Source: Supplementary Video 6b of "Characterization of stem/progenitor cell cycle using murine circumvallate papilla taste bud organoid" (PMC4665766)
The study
The authors grow three-dimensional organoids in Matrigel from mouse circumvallate papilla, a taste-bud-bearing tissue of the tongue, and use fluorescent reporter mice and live confocal imaging to study how the cells in them cycle.

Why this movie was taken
Their other reporter, FUCCI2, loses its fluorescence around division, so daughter cells cannot be followed with it. Organoids were therefore made from H2B-EGFP transgenic mice, in which a fluorescent histone marks the chromatin, so each nucleus is green throughout the cell cycle. No drug treatment is described. Single panel: green is H2B-EGFP; the grey image appears to be transmitted light (the caption does not say). Z-stacks were taken on a confocal microscope with a x20 objective every 5 min; this is the 2D version (video 6a is the 3D one). 192 frames, printed clock 0.0 to 955.0 min (about 16 h; the caption says 15 h). Scale bar 50 µm. The day of culture is not given.

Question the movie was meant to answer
What do individual nuclei do over these hours, do any divide, and if so where in the organoid and when?

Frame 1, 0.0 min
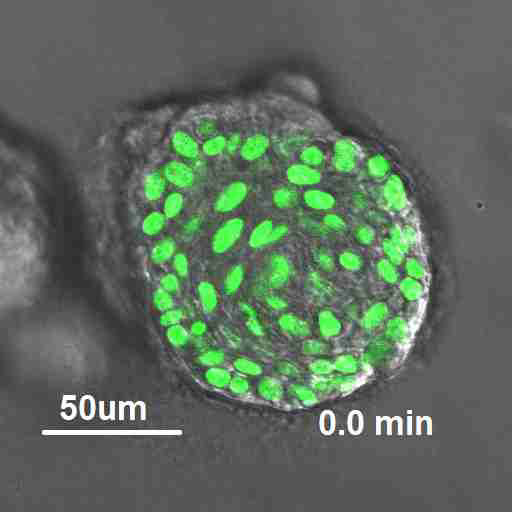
This organoid is a ball of tongue epithelium, about 100 µm across, grown from circumvallate papilla progenitors and organised like a stratified epithelium turned inside out. In the papilla, basal progenitors sit on the basement membrane and divide, and their daughters either renew the basal layer or leave it to become taste cells or flattening keratinocytes. Here the surrounding Matrigel probably plays the basement membrane's part, so the proliferative layer should be the outer one, with older cells displaced inward.

The nuclei fit that plan. At the rim, small round-to-oval nuclei about 8 µm long are packed closely, one to two deep. Inside, nuclei are more widely spaced, several longer and elongated, and they curve around the centre, as expected if differentiating cells enlarge and flatten in concentric layers. The faint, patchy nuclei near the core may lie out of focus or may be losing chromatin in terminal differentiation or death; one frame cannot tell. Cell identity is inferred from position, as no lineage marker is present.

H2B-EGFP stays on chromatin through mitosis, so condensation, a metaphase plate and separating daughters should be followable. Nearly all nuclei are now smooth interphase ovals, with no clear mitotic figure. The test is whether divisions stay confined to the rim.

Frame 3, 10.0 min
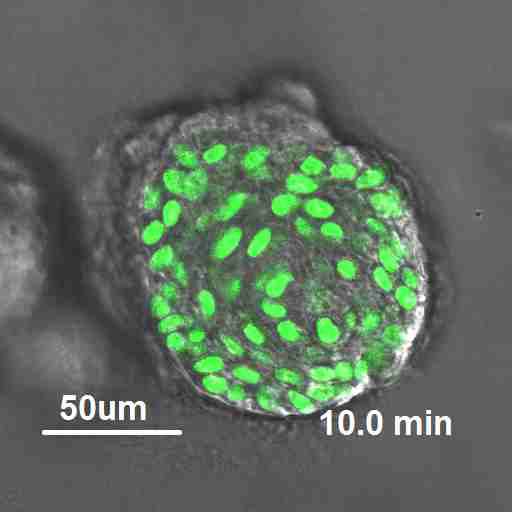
No cell visibly divides in these ten minutes, and the organoid keeps its layered architecture: compact nuclei at the rim, with longer nuclei curving around the core. Mammalian mitosis usually lasts half an hour to an hour, so so short a gap says little about how often these cells cycle. The nuclei shift by about 3 µm together with a speck outside the organoid, so the sample has drifted and the cells have not migrated.

Focus has probably shifted too, because some nuclei fade while others sharpen. This corrects part of the first note: at least two faint nuclei near the core are now smooth, solid ovals, so they were probably out of plane, not losing chromatin. A dim, patchy area beside them remains unexplained.

A broad, mottled nucleus has come into view near the rim on the upper left. It may be preparing for mitosis, but it could also be a partly out-of-focus or overlapping nucleus; condensation into a compact plate would decide.

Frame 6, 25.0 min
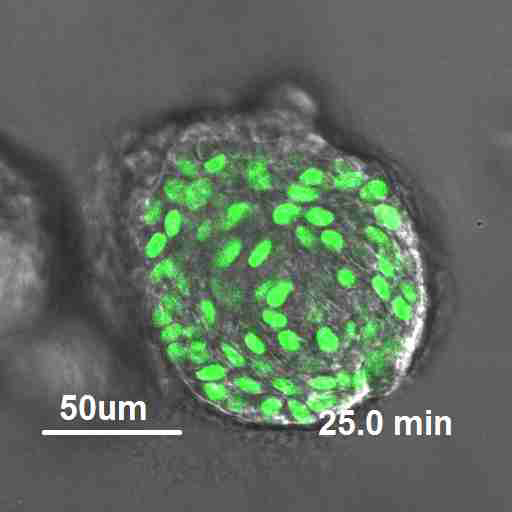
No cell visibly divides in these fifteen minutes: no nucleus condenses into a metaphase plate or splits into paired daughters, and the layered arrangement holds. The nuclei again shift by about 3 µm together with the outside speck, so this is drift. They also change plane unevenly: a mottled nucleus at the right rim becomes a smooth oval, while several at the left rim grow dim and patchy. Mottled H2B-EGFP is therefore a weak sign of mitosis here, since an interphase nucleus clipped by the focal plane can look the same.

That weakens the case for the broad nucleus at the upper left. It stays about 12 µm wide and mottled, neither rounding nor compacting, and its neighbour turns patchy too. Slow early prophase remains possible, but a large interphase nucleus or an overlapping pair is more likely. The dim patch near the core also persists without clear condensed fragments, so cell death there is still unproven.

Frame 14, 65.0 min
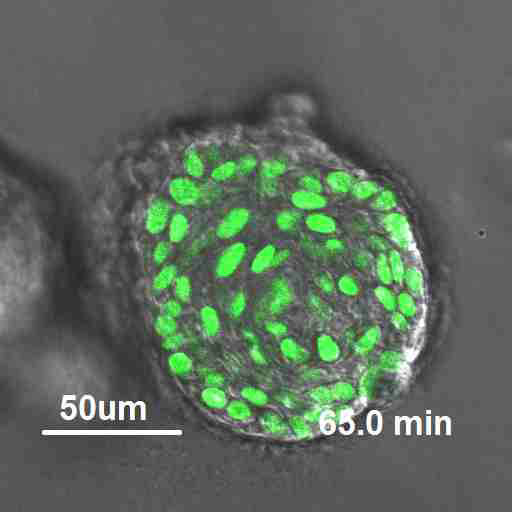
No division is evident over these forty minutes, a span in which a typical mammalian mitosis could run most of its course. No nucleus forms a metaphase plate or separates into condensed daughters, so few cells in this plane seem to be entering M phase. A second nucleus appears beside a long inner one near the centre, but the long nucleus stays smooth and full-sized until then. The newcomer is therefore more likely a neighbour entering the plane than a daughter.

Gradual fading and sharpening of neighbouring nuclei again points to a changing optical section. The mottled left-rim nuclei become crisp ovals, and a large smooth nucleus now lies in the upper-left cluster, further weakening the prophase idea. The dim patch near the core resolves into a slim intact nucleus, so my earlier suspicion of death there was probably wrong. The bright nucleus beside it fades into a diffuse haze without condensed fragments, so it has probably left focus, though chromatin loss cannot be excluded.

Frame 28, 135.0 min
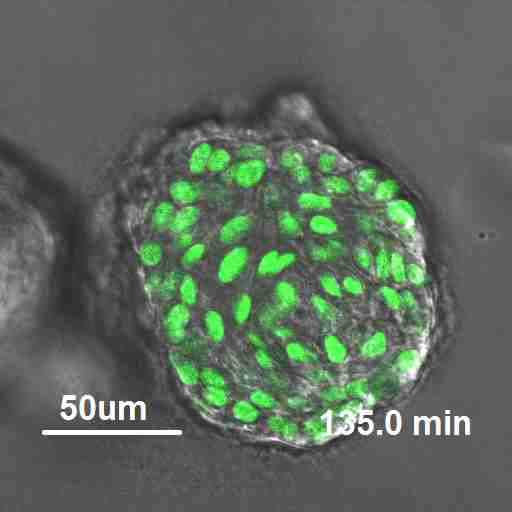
The organoid's cells remain in interphase as far as this plane shows. No nucleus condenses, lines up as a plate or separates into paired sisters in these seventy minutes, though cells outside the section could be dividing. The two touching inner nuclei near the centre brighten into a heart shape but stay smooth and joined throughout. Anaphase sisters would separate within minutes, so these are probably overlapping neighbours. A full-sized nucleus also appears beside one at the upper-left rim, without visible condensation, so it more likely entered the plane than arose by division.

The inner nuclei largely keep their places and orientations, consistent with settled, non-dividing cells. The rim shows more turnover, but the adjacent organoid sharpens too, so changing focus probably explains much of it. The slightly wider outline is therefore not firm evidence of growth.

The core haze has resolved partly into a smooth, bright nucleus, weakening the earlier suggestion of chromatin loss; a diffuse patch remains beside it.

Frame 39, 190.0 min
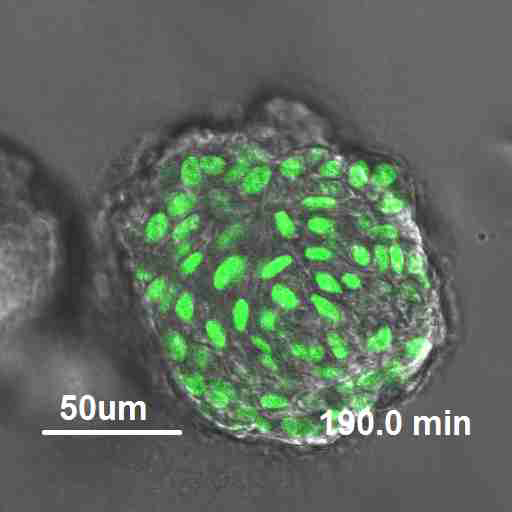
An outer-layer cell on the left flank very probably divides here, the first mitosis caught in this section. Its round, mottled nucleus hollows into a rim of chromatin by 160 min and condenses into a spiky band about 9 µm long at 165-180 min, as expected while chromosomes gather on the spindle. By 185 min a small, dense mass lies about 6 µm away. That jump is too abrupt for drift and fits one anaphase sister, with the other out of plane; the visible one is already dim by 190 min.

The organoid is also slowly turning as a unit. Left-rim nuclei move about 4 µm away from the upper rim while right-rim nuclei climb toward it, and the outside speck and neighbouring organoid stay put. The turn is only 3-4° in 55 minutes. Kidney epithelial cysts in Matrigel can rotate by collective migration [PMC12714399], but gel relaxation could also do this. Some tilt would explain why other nuclei fade and sharpen without condensing.

Inner cells stay undivided: the heart-shaped pair becomes one smooth nucleus, supporting overlapping neighbours, and the core haze becomes a small, rounded nucleus.

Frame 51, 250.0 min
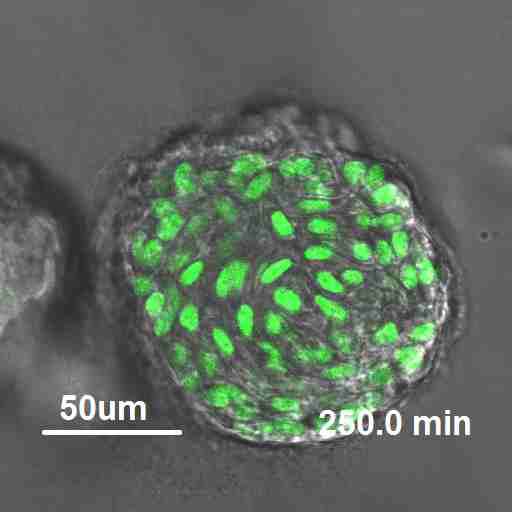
The organoid keeps turning in the same direction, by about 4° in these 60 minutes, and no further cell visibly divides. Left-rim nuclei advance about 4-8 µm, right-rim nuclei move about 5 µm the opposite way, and the outside speck shifts by less than 1 µm. Several elongated nuclei right of the core barely change place, but they lie near the axis of the turn, which sits roughly 14 µm from the centre toward the upper right. Inner and outer nuclei turn through similar angles, so the ball moves as one body and the rim is not sliding past an anchored core. Basal-like cells crawling on the Matrigel could drive this, although tilt or uneven relaxation of the gel remains possible.

The daughter left in view by the left-flank division fades by about 200 min, so its return to interphase is not seen. The turning also creates misleading pairs. Two nuclei touching at the upper rim appear to have drawn together, the reverse of separating sisters, and the right-rim pair probably comes from dim nuclei carried into the plane. An upper-left inner nucleus fades almost completely without condensing or fragmenting, consistent with leaving the section.

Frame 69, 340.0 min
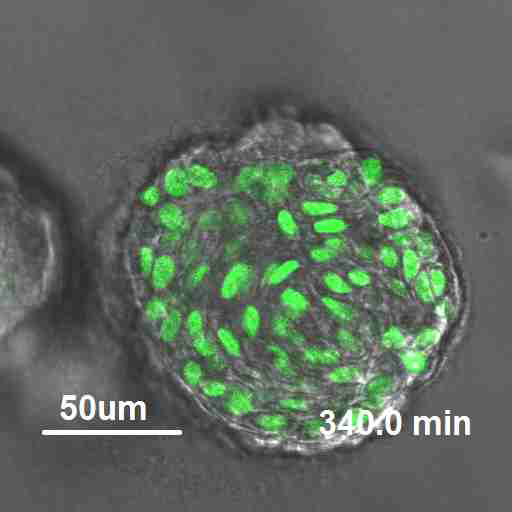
The inner cells stay in interphase and hold their arrangement, while cells at the upper-left edge of the outer layer divide, mostly just outside this section. A small nucleus appears faintly at the outermost upper-left rim by 300 min and rounds up to about 6 µm by 340. The companion 3D view of this organoid shows its likely origin: a cell there condenses by 275 min and splits by 290, and one daughter then reaches this plane. A neighbour condenses at about 305-315 min in that view and splits by 325. One of its sisters is probably the dense bar that flashes into this section at 325 min beside a large smooth nucleus. Seen alone, neither figure would prove mitosis.

About ten elongated nuclei around the core keep their spacing and angles for 90 minutes, shifting together by only about 2 µm, consistent with settled, probably differentiating cells. Other large, smooth nuclei that fill in along the left rim at 280-295 min more likely reflect a shift in plane. An oval nucleus right of the core becomes two-lobed near 325 min, but dims without forming a compact plate, so an overlapping neighbour is likelier than mitosis.

The steady turn has nearly stopped, at about 1° over the interval. Two cells at the upper rim have rounded outlines and unequal nuclei, but one view cannot separate division from damage.

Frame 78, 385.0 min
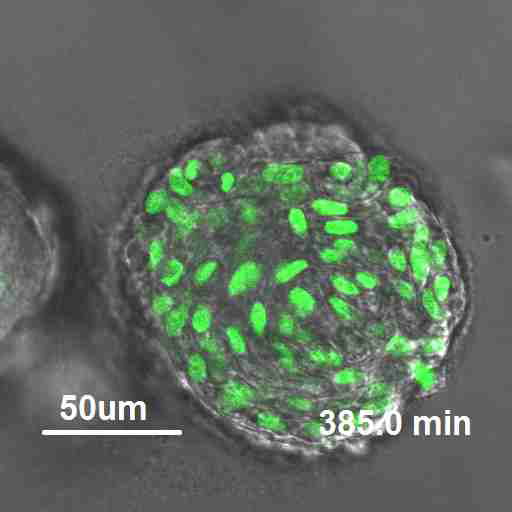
A cell in the outer layer at the upper left divides here, in the most complete sequence so far. Its ordinary oval nucleus darkens into clumps by 365 min and is a compact, bright, bar-like mass at 370-375. By 380 min two small, dense chromatin masses lie about 12 µm apart, and both persist at 385 min. That sequence fits condensation, then anaphase, where spindle forces pull the sisters apart within minutes; drift of unrelated nuclei into the plane would not explain the compaction. The sisters separate obliquely, so one section cannot show whether one was sent inward.

A second outer-layer cell, on the left flank, is very probably in prometaphase. Its large nucleus turns coarsely mottled by 370-375 min, becomes a jagged, bright mass at 380 and a C-shaped one at 385, as when chromosomes form a ring around the young spindle. A plate or separating sisters must still show whether it completes division.

The elongated inner nuclei stay smooth and undivided, shifting together by about 3 µm. With the earlier outer-layer figures, these events support a proliferative outer layer, though the sample is small.

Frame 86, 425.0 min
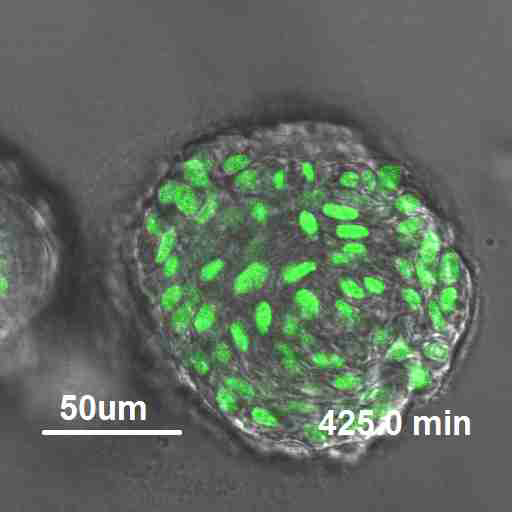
Another outer-layer cell, at the upper rim, divides here in the clearest mitosis so far. Its large nucleus becomes coarsely mottled by 405 min and contracts into an irregular ring by 410, as condensed chromosomes gather around the forming spindle. A dense plate stands across the layer at 415-420, and by 425 two compact sister masses lie about 11 µm apart. This plate-to-sisters step within five minutes fits anaphase. The sisters separate roughly along the rim, so this division probably keeps both daughters in the outer layer, at least initially.

The earlier upper-left division also gains support: the more inward of its daughters broadens and dims from 390 to 405 min, as expected when chromatin decondenses and the nuclear envelope re-forms.

The C-shaped left-flank nucleus contracts into a dense body 6-7 µm long by 390-395 min, then broadens toward 425. That fits a daughter re-entering interphase, and the companion 3D view shows two compact masses there at 395 min, so this cell very probably divided with its sister outside the section.

Inner elongated nuclei again stay undivided, strengthening the outer-layer bias. The organoid now turns by nearly 4° against its earlier direction.

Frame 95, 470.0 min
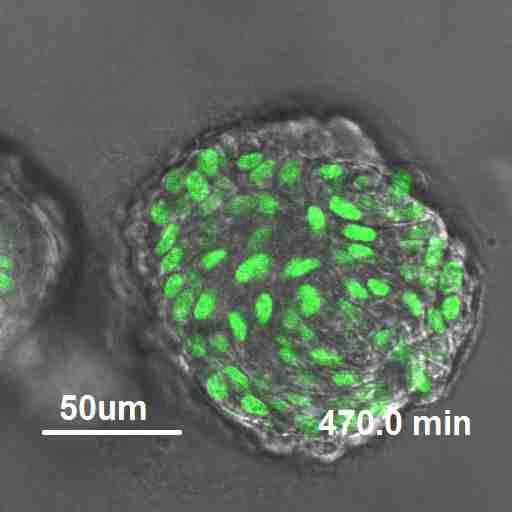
The upper-rim division finishes, and its daughters return to interphase. The sister chromatin masses move from about 11 to nearly 14 µm apart by 430 min, then separate only slightly more. By 440-450 min the narrow bars have broadened into rounded nuclei, as expected when the anaphase spindle has done its work, chromatin decondenses and the envelopes re-form. Both daughters still sit side by side in the outer nuclear layer at 470 min, supporting division within it; their later fate is open. No other clear mitosis appears.

The organoid turns by a further 4°, again opposite to its turn before 250 min: left-flank nuclei now climb toward the upper rim and right-flank ones descend, while the outside speck stays nearly still. Inner elongated nuclei move and tilt with it, so the whole ball rotates. A reversal is easier to square with crawling cells changing direction than with simple one-way relaxation of the gel, though neither is shown. The two round-outlined upper-rim cells lose visible nuclear signal, leaving one small dim nucleus; damage or tilt out of plane remain possible.

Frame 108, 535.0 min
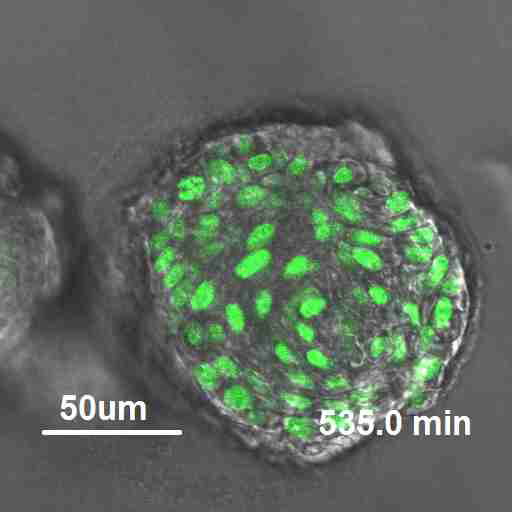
An outer-layer cell on the right flank divides here, showing that mitosis is not confined to the upper and left rim. Its large nucleus clears in the middle by 475 min and collapses into a dense, irregular bar about 10 µm long by 480-485, as chromosomes gather on the spindle. By 490 min two parallel bars lie about 8 µm apart, and by 495 about 13 µm, a pace that fits anaphase. They separate mainly along the rim. The sister nearer the margin soon leaves the section, while the other broadens into a small rounded nucleus by 510-530 min, still in the outer layer.

Another outer-layer cell, at the upper left, is entering mitosis. Its nucleus is large and rounded at 515 min, becomes irregular and bright by 525, and by 535 holds thick chromatin clumps separated by dark gaps. That fits late prophase or prometaphase; a plate or separating sisters must confirm division.

The organoid keeps turning by 3-4°, left-flank nuclei climbing and upper ones moving toward the right flank, with inner nuclei following. Inside, one long nucleus right of centre gradually becomes two-lobed while dimming, without a compact plate, so overlap or sectioning is likelier than division. The neighbouring organoid also loses its nuclei, consistent with a shift in plane.

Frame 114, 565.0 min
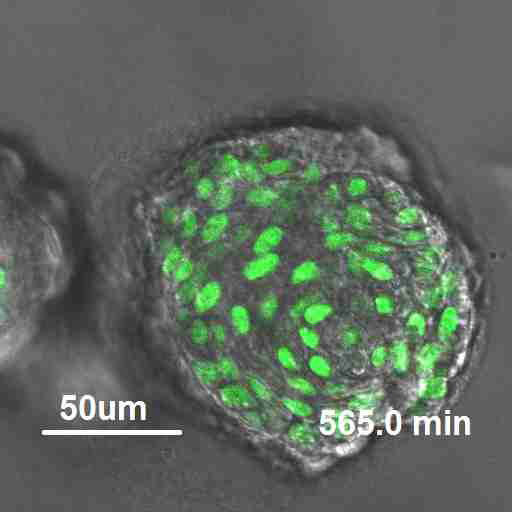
The upper-left outer cell completes its mitosis, mostly outside this section. It still holds clumped chromatin at 540 min, but by 545 no bright mass remains at its site here. The companion 3D view of this organoid shows two compact masses side by side there at 545 min, as in anaphase, one of which then dims as its chromatin decondenses. In this plane a small compact nucleus appears at that place by 550 min and is a rounded nucleus by 565, so it is probably that daughter. The cell therefore passed from clumped prometaphase to separated sisters within about five minutes.

After allowing for a drift of about 4 µm shared with the outside speck, the organoid keeps turning by roughly 3-5° in the same direction. Left-flank nuclei move toward the top while upper ones move toward the right flank, and such turning also swaps cells through the section.

Near the right flank, a wedge-shaped nucleus becomes crescent-like by 560-565 min. Without fragments or sisters, indentation by a neighbour or vacuole is likelier than mitosis, though early death remains possible. The long inner nuclei stay undivided. A cleft opens at the lower-right margin, from either local retraction or a changed plane.

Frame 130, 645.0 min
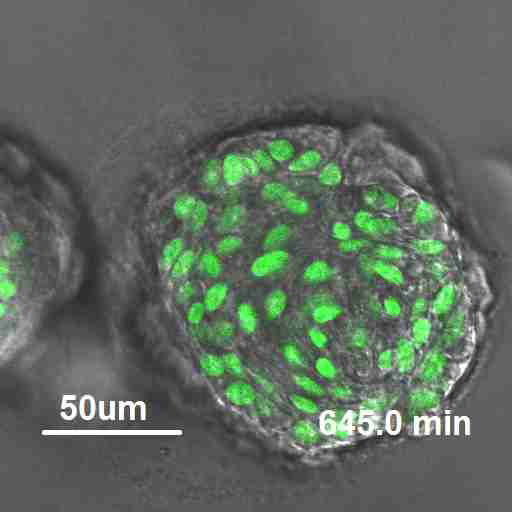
No cell visibly divides in this section in these 80 minutes. The outer layer is in interphase, with large, smooth oval nuclei along the upper and left rim and no plate or paired condensed sisters. Mitosis is not silent elsewhere: in the companion 3D view a pair of sisters separates at the lower left at about 570 min, outside this plane. The pause therefore reflects sampling as much as biology.

The upper rim looks more crowded mainly because the section has changed. Around 605-620 min its nuclei fill out while an inner nucleus dims, another sharpens, and the outside speck vanishes. The compact upper-left nuclei thus give way to interphase ovals, and the daughter of the recent upper-left division can no longer be picked out.

A small, bright, rounded nucleus appears right of the core at about 605 min and persists without fragmenting. It could be an end-on nucleus or early pyknosis.

The crescent-like nucleus is replaced by a smooth oval and the lower-right cleft largely disappears, weakening the earlier suggestions of death and retraction. The elongated inner nuclei stay undivided, shifting about 3-5 µm together, mostly by drift, with about 2° of continued rotation.

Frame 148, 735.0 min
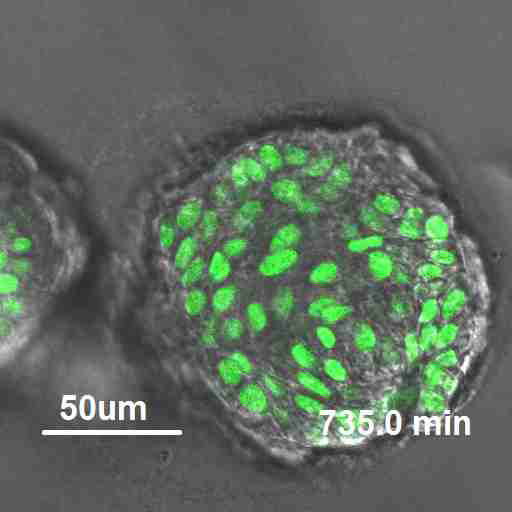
No cell divides convincingly in these 90 minutes, and most nuclei remain smooth interphase ovals, although a brief anaphase or one outside the section could be missed. One inner nucleus near the upper right now resembles a metaphase plate: a bright bar about 12 µm long. It was already a slim rod throughout the interval, however, so a flattened nucleus seen edge-on is more likely than mitosis.

Most inner nuclei move about 3 µm toward the right flank and some upper-rim nuclei about 6 µm, while the outside speck and the organoid's outline barely move. Left-flank nuclei do not climb as in-plane turning predicts, so the ball is probably rolling, with cells entering and leaving the section.

That fits the changes right of the core, where a two-lobed shape resolves into one oval and a faint nucleus sharpens gradually. The small, bright nucleus I considered pyknotic fades without fragmenting, so leaving the plane now looks likelier. A bright, round nucleus at the upper-right rim is smooth and uncondensed, so it cannot yet be called premitotic.

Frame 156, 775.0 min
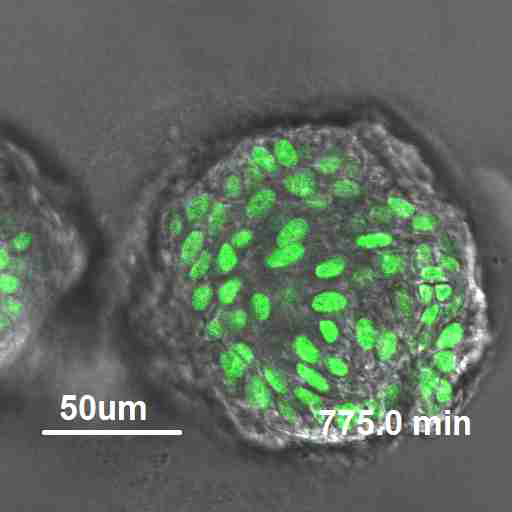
No cell visibly divides in these 40 minutes. The inner nucleus that resembled a metaphase plate stays a smooth bar throughout and rounds into a slim oval without splitting, so it was almost certainly a flattened interphase nucleus seen edge-on. The round nucleus at the upper-right rim shrinks and fades within about 15 minutes without condensing, so it probably left the plane.

On the right flank, two small nuclei about 6 µm apart sharpen from dim outlines by 750 min and stay facing each other across a thin cell border. They could be recent sisters after cytokinesis, but no plate or separation preceded them, so neighbours entering the section are equally possible. Inside, a two-lobed nucleus resolves into one smooth oval, again favouring overlap.

Left-flank nuclei rise about 3-4 µm and upper ones move about 6 µm toward the right flank, a turn of roughly 3° in the earlier direction, with some sideways shift. In-plane rotation has therefore resumed, probably alongside some rolling.

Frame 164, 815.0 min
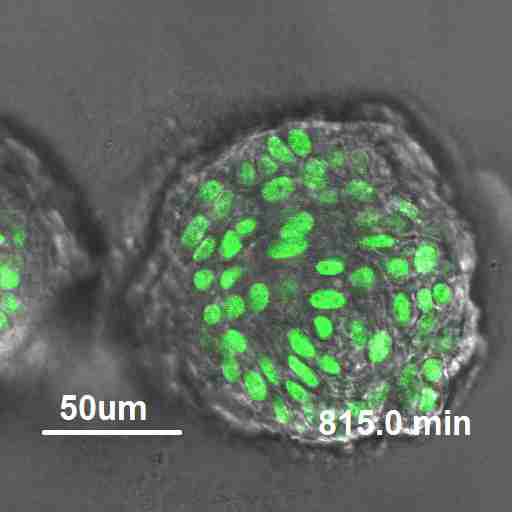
The organoid keeps turning as a nearly coherent ball, and no cell visibly divides in these 40 minutes. Left-flank nuclei climb about 5-6 µm, upper-rim ones move about 6 µm toward the right flank and lower ones sweep left, a turn of roughly 5-7° in the earlier direction. Inner nuclei shift less, as expected nearer the axis. Outer cells crawling on the Matrigel could drive this, though gel relaxation cannot be excluded.

The two facing nuclei on the right flank fill out from about 5 to 6-7 µm and round up, yet stay about 6 µm apart. That would suit daughter nuclei re-expanding in early G1, but better-centred sectioning of two neighbours looks the same, so their origin stays open.

At the lower left, two abutting nuclei draw apart from about 6 to 10 µm. They do so gradually and without condensing, which fits overlapping neighbours shifting through the section better than anaphase. The elongated inner nuclei remain undivided.

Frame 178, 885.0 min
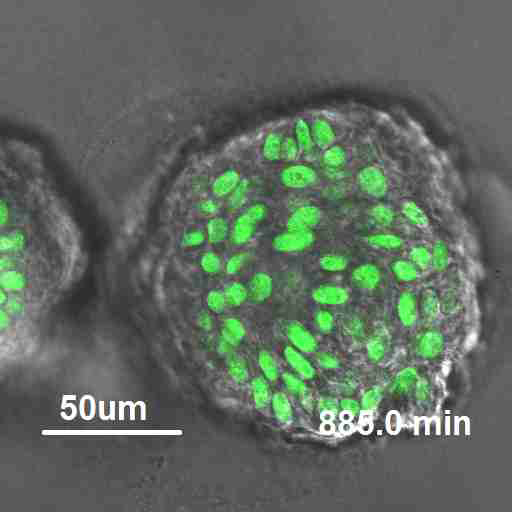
An outer-layer cell on the left flank very probably divides here, adding a late mitosis to the earlier outer-layer events. Its mottled oval nucleus becomes an irregular, spiky, bright mass by 855-860 min and an open ring by 865, as expected when condensed chromosomes gather in prometaphase; the edge of an ordinary nucleus would not look so jagged. At 870 min the ring is gone and a single dense bar, about 7 µm long, lies some 5 µm from its centre. The companion 3D view shows a second bright mass on the opposite side at that moment, so the bar is probably one anaphase sister. The other enters this section by 880 min, and at 885 two small nuclei sit about 12 µm apart along the rim, flanking the original site and still in the outer layer. No metaphase plate was caught.

The elongated inner nuclei stay smooth and undivided. Left-flank nuclei climb about 6 µm and upper ones move about 9 µm toward the right flank, continuing the turn, while lower nuclei barely follow, so tilt or local shear probably contributes. The facing right-flank pair dims together without changing its spacing, consistent with leaving the section; its origin stays open.

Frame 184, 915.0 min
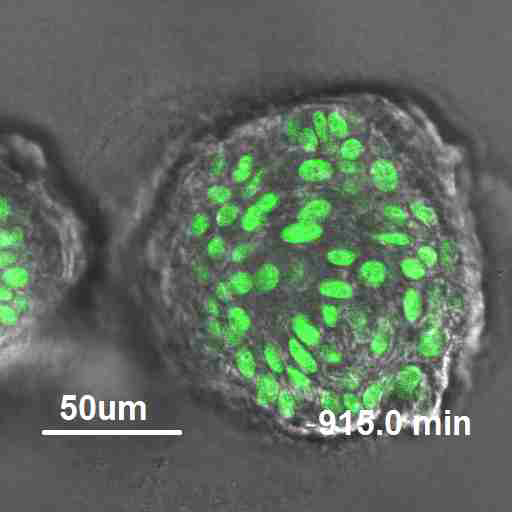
An outer-layer cell at the upper left is probably entering mitosis. Its broad oval nucleus clears in the middle by about 910 min, leaving a chromatin-rich rim, then becomes a narrow, lumpy mass by 915 min. That fits late prophase giving way to prometaphase, when the nuclear envelope breaks down and chromosomes gather. The one-step narrowing could still be a tilted interphase nucleus, so a plate or separating sisters must decide.

The left-flank pair now looks more like true daughters. They stay about 12 µm apart, and the upper one grows from roughly 5 to 8 µm wide, as expected when chromatin decondenses in early G1. Both remain in the outer layer. The inner elongated nuclei stay undivided.

The turn continues by about 3°: left-flank nuclei climb about 5 µm and upper ones move as far toward the right flank. Lower and right-flank nuclei barely follow, beyond a drift of about 1 µm. The organoid may be pivoting about its lower-right side, perhaps where Matrigel grips it, which would explain the earlier lag without local shear.

